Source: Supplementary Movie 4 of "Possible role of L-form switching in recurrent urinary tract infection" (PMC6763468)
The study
The authors collected urine from older patients with recurrent infection, isolated the bacteria, and test how they respond to antibiotics that act on the cell wall, in culture medium, in urine and in zebrafish larvae.

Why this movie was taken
It follows E. coli strain ST144, isolated from one patient, with phosphomycin (0.4 mg/ml), an antibiotic that interferes with the synthesis of cell-wall precursors. The cells lie on a thin agarose pad made with osmoprotective medium (brain heart infusion with 0.5 M sucrose and 8 mM MgSO4), at 30 °C. A companion movie uses the same strain and drug on medium without osmoprotection. This is a single-panel, greyscale phase contrast time lapse; there is no fluorescent marker, and dense objects look dark. The file has 160 frames of 250 by 250 pixels. The frame interval, total duration and scale are not given for this movie, and no clock or scale bar is visible in the first and last frames.

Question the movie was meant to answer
What happens to the shape, growth, division and survival of these bacteria over time in the presence of the antibiotic on this medium?

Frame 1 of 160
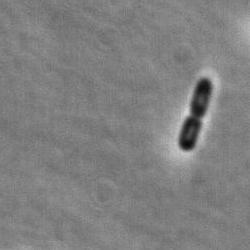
Two sister *E. coli* cells lie end to end, at or just past the close of a division: a deep constriction separates them, though phase contrast cannot tell whether the septum has sealed. Each is still a straight-sided rod with rounded poles, so the peptidoglycan wall, a cross-linked mesh between the inner and outer membranes, is still setting the shape. In growing *E. coli*, the elongation machinery guided by MreB inserts new wall along the sides, while the FtsZ-organised divisome builds the septum; both draw on the same precursor, lipid II. Phosphomycin blocks MurA, the first committed enzyme of precursor synthesis, so it should starve both at once while wall-cutting hydrolases stay active.

In ordinary medium, a weakened wall usually gives way to turgor and the cell lyses. Here sucrose lowers the osmotic difference across the membrane and magnesium helps stabilise the envelope, so the experiment asks whether cells can outlive their wall, and whether they keep growing or dividing without it.

For now both sisters are uniformly dense and sharply bounded, with no bulge or loss of contents, so their cytoplasm is retained. The paler centre of each is probably the nucleoid, less dense than the ribosome-rich poles. Drug damage is not yet visible.

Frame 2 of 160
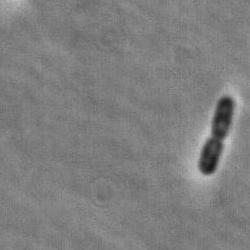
Both sisters are still growing as rods: the pair has lengthened by roughly 8% from pole to pole, with little change in width. The side walls must therefore still be admitting new material or stretching in a controlled way. The likeliest reason is that lipid II and its precursors made before the block are still feeding the elongation machinery. The drug may also still be building up in the cytoplasm, since in *E. coli* it enters through the sugar-phosphate transporters GlpT and UhpT. One interval cannot separate these, or rule out resistance.

The constriction between the sisters persists without visibly deepening, and they stay attached. The interior now looks patchier, with two paler zones in the longer sister where there was one. This could be nucleoids separating ahead of another division, but a small focus change could produce it too. The envelope shows no bulge and the cytoplasm stays dense, so biomass synthesis continues and wall failure has not begun.

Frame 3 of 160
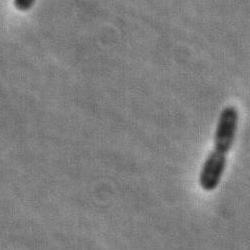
Both sisters are still elongating as walled rods: the pair has gained roughly another 6% from pole to pole, shared by the two cells, with little change in width. That is close to the previous step, so there is no clear slowing. Two successive steps of controlled lengthening favour continued wall insertion over passive stretching, probably still fed by lipid II made before MurA was blocked. Incomplete inhibition or tolerance remains possible.

The sisters stay joined at the constriction, which is not measurably narrower, so this movie does not yet show whether the septum can finish. In the longer sister the two paler zones persist and now lie farther apart, one of them near the junction. This makes segregating nucleoids somewhat more likely than a focus effect, though phase contrast cannot confirm DNA.

Neither envelope bulges and the cytoplasm stays dense. A neighbouring cell's pole has appeared mainly through field drift, so it does not measure that cell's growth.

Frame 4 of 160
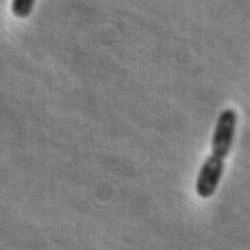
Both sisters are still growing as walled rods, but the shorter one is starting to lose strict control of its width: the pair has lengthened by about another 6% from pole to pole, while the shorter sister is now roughly a tenth wider than at the start and the longer one slightly less so. A focus change would broaden both equally, so only the difference between them is informative. With the relative rate of lengthening holding over three intervals, elongation shows no sign yet of running short of wall precursor. A residual lipid II pool could still explain this, but each further step at this pace makes slow drug entry or incomplete MurA inhibition a more serious alternative.

The shorter sister now also shows two paler zones, one beside the junction and one toward its outer pole, with denser cytoplasm between them. The same arrangement in both cells fits nucleoids separating while ribosome-rich cytoplasm fills the gap, so the chromosome cycle is probably continuing alongside growth, although focus still affects this contrast.

The sisters remain attached, and their constriction looks slightly crisper but not convincingly narrower, so septum completion is unresolved. Neither envelope bulges or loses contents.

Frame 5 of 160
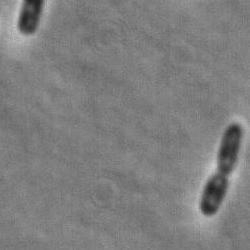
Both sisters are still making or admitting side wall as they lengthen, by about another 6% from pole to pole, but their width is no longer held constant. The shorter sister is now some 15-20% wider than at the start and the longer about 10%; focus may account for the part they share, so the shorter sister's wall is probably the first to yield. The pair is now more than a quarter longer than at the start. That weakens my earlier preference for leftover lipid II: in other *E. coli* work, the pools of lipid II and its soluble precursors amount to only a few percent of the wall. Slow drug entry or incomplete MurA inhibition now looks more likely, although wall thinning as hydrolases cut old strands would also explain the gradual widening.

The shorter sister's outer paler zone is now distinct, with dense cytoplasm separating it from the one beside the junction, which supports continuing nucleoid separation. The matching outer zone in the longer sister is less distinct, so focus still limits this reading. The junction is at most slightly narrower and has not parted, and neither envelope bulges or loses contents.

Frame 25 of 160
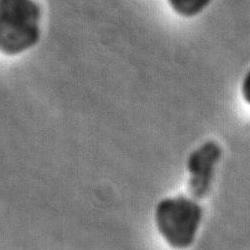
The cells are losing control of their rod shape but not bursting. This argues against resistance and makes the earlier elongation look like a lag before precursor starvation took hold. Lengthening stopped as the first bulge appeared: the pair, which had been gaining about 6% per frame, gained almost nothing at frame 6, when the shorter sister, already the wider one, bulged at its flank. By frame 7 it was lobed; by frame 9 it had enlarged sharply, and it has since smoothed and grown more slowly, to about three times its projected area at the start. Probably the inner membrane and cytoplasm pushed through a local gap in the thinning peptidoglycan, which hydrolases keep cutting. It stays dense, so it keeps its contents and has probably added biomass rather than only water, although flattening could exaggerate its size.

The longer sister followed about nine frames after the shorter one's first bulge, swelling from one side near mid-cell around frame 15. Its outer half is now dense and lobed, while the half toward its sister is paler, perhaps because cytoplasm has shifted into the bulge; partial leakage is possible. A neighbour bulged sideways at about frame 7, and its rod merged into a large dense body by frame 14. I see no completed division, and whether the sisters have separated is unclear.

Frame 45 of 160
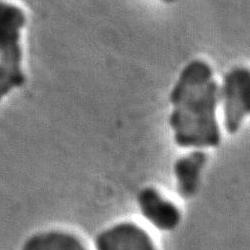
The wall-deficient cells are now producing separate bodies, so loss of rod shape has not ended their proliferation. By frame 30 the longer sister's lobed, half-pale form had become two dense parts joined by a thin bridge, and one frame later they were clearly apart. The bridge ran between its own two halves, so this is division of the longer sister. Because both products are dense, the leakage I suggested earlier now looks less likely.

The split is irregular, with no regular mid-cell septum visible. In other wall-deficient *E. coli*, excess membrane makes the cell lobe and divide, and proliferation does not require FtsZ (PMC4244569), though that point has been disputed (PMC11589767); something similar probably acts here, but residual divisome activity cannot be excluded. The lower product has since elongated and acquired a waist, perhaps preparing to split again.

The shorter sister's body pushed out a broad lobe and small surface blebs around frames 35-38, then drew back to the edge of view, where it remains as a rounded cap. Meanwhile a large neighbour travelled in from outside the field and came to rest beside the longer sister's upper product. It changed from a smooth oval at frame 39 to a lobed, elongated body by frame 43, as expected of a soft envelope; its paler interior may reflect flattening or diluted cytoplasm.

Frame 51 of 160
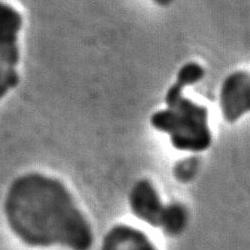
The wall-deficient cells are now reshaping mainly by lobing and pinching, which supports scission driven by excess membrane over a regular septum. The large neighbour that had travelled in beside the longer sister's products was cleft from one side within about one frame. The cleft then deepened more slowly, leaving a rounded head on a thin beaded neck while a second arm pushed out opposite. All parts still look connected. Its body darkened as it narrowed, so its earlier paleness probably reflected flattening rather than diluted cytoplasm.

The longer sister's upper product stretched into a dumbbell over about three frames, then split within one, between frames 48 and 49. It left a small, pale remnant and a dense round body against the lower product. Unequal partitioning of cytoplasm fits, but the remnant may have leaked and its viability is doubtful.

The shorter sister's body stays at the edge of view and is developing a pale centre. Another large cell beside it, coming into view from the same edge, spread from oval to pear-shaped without bursting; it paled as it broadened, so flattening contributes. Whether it is the shorter sister's product or an unrelated cell is out of view.

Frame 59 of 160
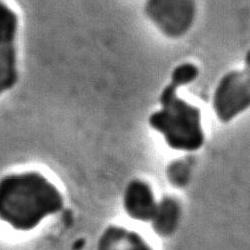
The large pear-shaped neighbour is now shedding small pieces of itself, so the swelling I read earlier was probably a prelude to scission. Its dense tail thinned within about one frame, and by frame 53 the tip had been left behind as a separate dense body while the main cell withdrew. The remaining blunt protrusion then narrowed over two to four frames into a second bead, still touching the parent. The parent lost over a third of its outline between frames 53 and 59 but became much denser, suggesting that it thickened and rounded rather than emptied, though faint material near the beads may be shed membrane or slight leakage. Such unequal pinching needs no septum, but whether these small bodies carry a chromosome, and could therefore proliferate, is unknown.

Pinching can also stall: the cleft neighbour keeps its beaded neck, and its side arm has shortened. One of the longer sister's paired bodies elongated and paled, probably by flattening. The pale remnant has enlarged by roughly half since frame 51 and now carries a tiny bud at one end, which argues against it being an empty shell. At the edge of view the shorter sister's body has become a dark rim around a pale centre, through a vacuole or phase inversion in a thick cell. Another neighbour pushed a broad, pale lobe into view within about two frames.

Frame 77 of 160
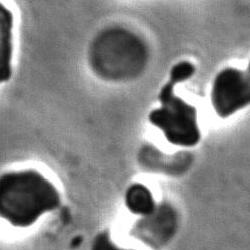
The wall-deficient cells are now diverging: some keep expanding or moving while others are arrested in shape. The broad pale lobe I described was a separate cell: it left its tapered shape for an oval by about frame 68, became nearly circular by frame 72, and gained about a quarter in projected area as it travelled fully into view past stationary neighbours. Rounding without lysis fits a soft envelope relaxing under membrane tension. Its travel is probably passive, from fluid flow or pushing by unseen cells, though motility cannot be excluded.

The longer sister's pale remnant kept enlarging, by about half between frames 59 and 69, drew its small bud back in by about frame 71, then spread within a few frames into a crescent curved beneath the beaded neighbour. Sustained enlargement makes it likely to be alive, although flattening could exaggerate the gain.

Of the paired bodies, one broadened and became unevenly pale while the other contracted into a compact sphere; cytoplasm may have passed between them if they remain connected. The sphere's pale centre may be phase inversion in a thick body. The neighbour's beaded neck has neither severed nor retracted, so its scission remains stalled. The shorter sister's ring-like body at the edge of view opened within one frame, at frame 60, leaving a dark piece beside a bright gap; it may have ruptured or folded, and most of it is out of view.

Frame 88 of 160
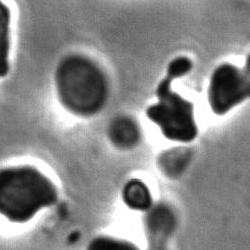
The longer sister's pale remnant has split, so its enlargement was growth that led to division. Its crescent became two separate bodies within one interval, between frames 78 and 79: one rounded up and moved slightly away, while the other stayed wedged beneath the beaded neighbour. Bending around that rigid-looking neighbour may have helped thin the middle, after which membrane tension would round the free product. No septum is visible. The round product then gained roughly half in projected area by frame 87, a sign of continuing growth, while the wedge paled and changed much less, so its prospects are unclear. Whether both carry a chromosome is unknown.

The large pale cell travelled mainly between frames 79 and 84, then nearly stopped. It switched its long axis from crosswise to upright, passing through a rounder form, which suits a soft body deformed by flow or confinement, although tumbling could contribute. Its margin sharpened and darkened without lysis.

The sphere's pale centre widened, through either phase inversion or a developing vacuole, while its partner narrowed and trailed a pale extension. The neighbour's beaded neck remains stalled.

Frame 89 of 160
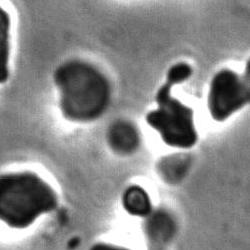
The large pale cell has abruptly lost its smooth oval outline, so its envelope is still soft enough to fold. Within one frame it became notched on one flank and pushed a short, blunt, denser lobe out beside the notch, while its overall size changed little. A taut membrane would resist an inward dent, so this cell probably now carries more surface than its volume needs, qualifying my earlier picture of it relaxing under membrane tension. In L-forms, surplus membrane permits this kind of lobing and can lead to scission, but local flow or uneven attachment to the pad could also deform the cell. Nothing visible presses into the notch. The cell has kept its density and has not lysed, and there is no neck yet, so division is only a possibility.

The beaded neighbour shows no real remodelling; it only shares the field's drift. The pale remnant's two products also remain intact and separate, without convincing growth over this single interval.

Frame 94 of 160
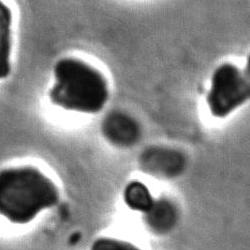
The wall-deficient state is not safe for every cell: the large neighbour with the stalled beaded neck vanished within one interval (frames 93 to 94), neck included, with no prior swelling or paling. Sudden lysis is the likeliest reading, since a membrane without a continuous wall can empty in an instant once torn. Only faint smudges remain, however, with no clear ghost, so detachment out of focus is possible. Its long-stalled scission ended in loss rather than division. The cell beyond it became notched on the side facing the gap in the same interval, perhaps released from contact or pulled by the collapse.

The longer sister's pale wedge had already begun broadening by frame 92; once its neighbour was gone it became a denser, smooth oblong, consistent with release from confinement and clearer phase contrast away from that cell's halo. The round product kept enlarging, by about a quarter since frame 89, and became oval.

The large pale cell darkened sharply, mostly between frames 92 and 93, while its outline shrank by about a fifth, so it probably thickened rather than lost contents. A pale pocket now lies at its notch, perhaps medium enclosed by infolding membrane. The sphere's partner drew in its pale extension and rounded up.

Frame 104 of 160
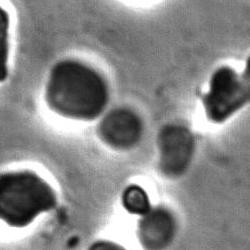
The longer sister's two separated products are still enlarging, so their survival without a full wall now looks more like growth than a brief aftermath of scission. The round product became rounder and gained nearly a third in projected area. The oblong swung from crosswise to upright within a few frames, probably passively, then lengthened more slowly and bent into a bean shape, gaining roughly half. Its shallow flank indentation has no counterpart opposite, so it is not yet a division site. Both stay fairly pale, so flattening may account for part of the gain.

The large cell's notch was largely filled by frame 96, and the cell became a smooth, broader, less dense body. That infolding was therefore reversible, not an early scission as I had suggested possible. A small pale spot persists inside, perhaps medium trapped as a vacuole, while growth or flattening may have used up the membrane slack.

The sphere stays small while its attached partner expands and develops a paler zone, possibly a vacuole. The small bodies near the formerly pear-shaped neighbour show no growth; they may lack a chromosome.

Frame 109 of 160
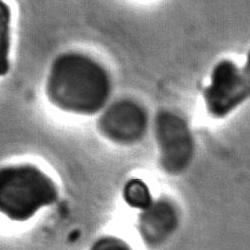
The longer sister's two separated products keep growing, which strengthens the case that pinching apart gave rise to viable wall-deficient cells. Each has gained about 15% in projected area since frame 104. The round product has become slightly oblong at little-changed density, so growth is likelier than flattening alone. The oblong lengthened slowly to frame 108, then more abruptly by frame 109. That last step brought little widening and a stronger curve, so it is probably partly reshaping of a soft body, on top of steady growth. Its inner flank is still concave, but there is no matching furrow opposite and no neck, so it remains a bend rather than a division site.

The sphere's attached partner has become less regular, and its paler zone is more distinct beside denser cytoplasm, which favours a vacuole or diluted region, though thickness could contribute. The sphere itself, the large cell with its internal pale spot and the small shed bodies barely changed. No cell visibly lysed or divided.

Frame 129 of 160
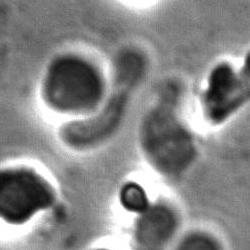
The longer sister's two products have moved from enlarging to lobing, which supports division driven by excess membrane in wall-deficient cells. The round product became triangular by about frame 113, then a crescent by 119, curving around the large cell. It lengthened further and formed a neck from about frame 124, giving a rounded head and a curved body that are still joined. Leaving a near-circular form requires more surface per volume, so membrane synthesis has probably outpaced volume growth; the large neighbour may guide the bend.

The oblong's bend largely straightened as it elongated, then a neck formed nearer one end, leaving a small head on a broad, angular body by frame 129. This unequal constriction shows no regular septum and is not complete. The two lineages gained roughly one half and two thirds in projected area, favouring growth, though flattening may contribute.

Survival is uneven in the same interval. One small shed body suddenly paled between frames 111 and 112 and never recovered, and between 112 and 113 the large dense cell at the field's edge, the neighbour whose rod had merged into a swollen body early on, disappeared and left only faint residue. Both probably lost their contents by sudden rupture. The large cell beside the crescent became slightly smaller and rounder without dividing.

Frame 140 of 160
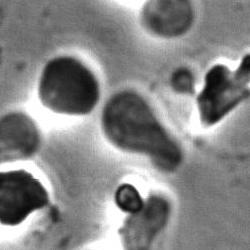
Both of the longer sister's separated lineages have now completed another round of scission, so wall-deficient cells here divide repeatedly. The oblong released its small head between frames 129 and 130, and its main body rounded up. The curved body's neck thinned to a tapering thread by frame 131 and had parted by 132, the two products recoiling to opposite sides of the large cell and becoming smooth ovals. Slow thinning followed by abrupt separation and rounding fits a soft tether giving way under membrane tension, with no regular septum visible. The two ovals then moved apart, one toward the upper edge of the view and one toward the opposite side, probably carried passively.

The oblong's main body soon elongated again, and by frame 140 had drawn out a blunt tail opposite the lost head, so surplus membrane is probably still accumulating. Its small product enlarged only modestly; whether it carries a chromosome is unknown.

The sphere's partner has become irregular, with a paler, granular part, through flattening or perhaps leakage. The large cell only changed its contour slightly and did not divide.

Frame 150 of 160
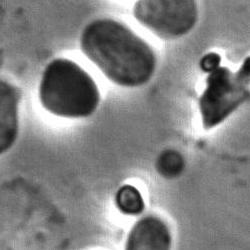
The wall-deficient population is now proliferating and losing cells at once. The oblong's main body finished another unequal scission: its tail narrowed into a neck by frame 143, then had separated by frame 144, leaving a small dense sphere while the main body recoiled and rounded beside the large cell. The tail's tip showed a paler cap over its dense core just before it parted. Having shed two small pieces, the main body elongated again by frame 150, so surplus membrane is probably still accumulating, although squeezing between neighbours may also shape it. Whether the new sphere carries a chromosome is unknown.

The formerly pear-shaped neighbour was still dense at frame 149 but one frame later had left only granular residue, clear evidence of lysis. It had not swollen or paled beforehand; its outline had slowly shrunk, as expected if its membrane ruptured suddenly.

The sphere's irregular partner regained density and became a smooth oval by about frame 147, then moved slightly away from the sphere, so my suggestion of leakage now looks unlikely. The oblong's earlier small head shifted against another dense body, without convincing growth.

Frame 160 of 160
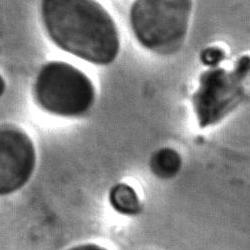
The wall-deficient cells are still growing and reshaping as the movie ends. The oblong's main body widened and lengthened, then tapered at one end and moved partly out of view; growth is likely, though flattening may contribute. The two ovals from the curved body's scission are both still present at the field's edges. The one at the side became constricted near its middle, tapered at frame 155, and by 156 was a smooth round body, with a small dense piece left near its earlier position. It has therefore probably divided again, one more generation of the longer sister's lineage, though any remaining connection lies out of view.

Two cells now show cytoplasm separating from an outer envelope. The small sphere shed by the oblong developed an off-centre dense core, and the other oval, beyond the main body, gained a pale cap. This probably marks a widened periplasm. *E. coli* L-forms made with other inhibitors keep their outer membrane, need it to proliferate, and can develop a vast periplasm (PMC7991099), although overlapping layers could look similar here.

The older sphere drew out a point as its partner left, perhaps a remnant tether. The large cell stayed dense and undivided. Overall, phosphomycin abolished rod shape, but osmoprotection let some cells keep growing and dividing irregularly while others were lost.

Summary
*E. coli* keeps its rod shape by continually adding peptidoglycan, and phosphomycin blocks the first committed step of precursor synthesis. The sisters first elongated as rods, by more than a quarter by frame 5, while widening slightly, so the block took time to bite. Lengthening then stopped: the shorter sister bulged at frame 6 and was lobed at 7, and the longer bulged at about frame 15, both without bursting. Sucrose and magnesium probably reduced osmotic stress and steadied the envelope.

Growth then continued without rod shape. The longer sister's lineage can be followed through repeated unequal scissions (frames 30–31, 48–49, 78–79, 129–130, 131–132, 143–144 and probably 155–156), with no regular septum visible. Slow necking and abrupt rounding fit surplus membrane driving scission, as shown for *E. coli* L-forms that divide without FtsZ (PMC4244569), though residual FtsZ activity cannot be excluded. Survival was uneven. The shorter sister's body moved to the edge of view and its fate is uncertain. Neighbours disappeared suddenly between frames 93 and 94, 112 and 113, and 149 and 150, and some cells never divided.

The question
On osmoprotective medium, phosphomycin abolished rod shape but not growth, division or survival for every cell. Frames 1–5 show rods, and frames 7–25 show lobed bodies forming. Products of one scission enlarged through frames 79–129, gaining roughly one half to two thirds between frames 109 and 129 alone, and divided again at 129–144, so scission products can proliferate. Frames 94, 113 and 150 show sudden losses. In the companion movie of the same strain and drug without osmoprotection, the cells followed bulged and soon became pale, empty-looking remnants, and none proliferated, which supports a need for osmoprotection. The movie answers shape clearly, and irregular division fairly clearly. Survival and growth are answered only partly: few cells are followed, they enter and leave the field, flattening affects apparent size, and the unknown frame interval prevents a rate. It cannot show wall absence directly or reversion after drug removal.

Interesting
First, size at scission did not decide fate. The pale remnant left at frame 49 was among the smallest products, yet it grew steadily and founded both later lineages, while a shed bead never grew and the sphere shed at frame 144 did not clearly enlarge. Unequal pinching may leave some without a chromosome. I am fairly sure of the pattern, but not of the cause; a DNA dye with lineage tracking would test it.

Second, by frame 160 a small sphere had an off-centre dense core and a larger cell had a pale cap. This could be cytoplasm withdrawn from a retained outer membrane, widening the periplasm, as described in other *E. coli* L-forms (PMC7991099). Confidence is moderate, because overlapping layers or focus could mimic it. Separate outer-membrane, periplasmic and cytoplasmic labels, or cryo-electron tomography, would decide.

Third, one large cell notched at frame 89, had largely smoothed by 96 and never divided in view, whereas smaller neighbours split repeatedly. The ratio of membrane to volume may set whether lobing becomes scission. I am sure the notch reversed, but the explanation is a guess. Three-dimensional membrane imaging while modestly lowering fatty-acid synthesis would test it, with FtsZ depletion checking for residual divisome activity.

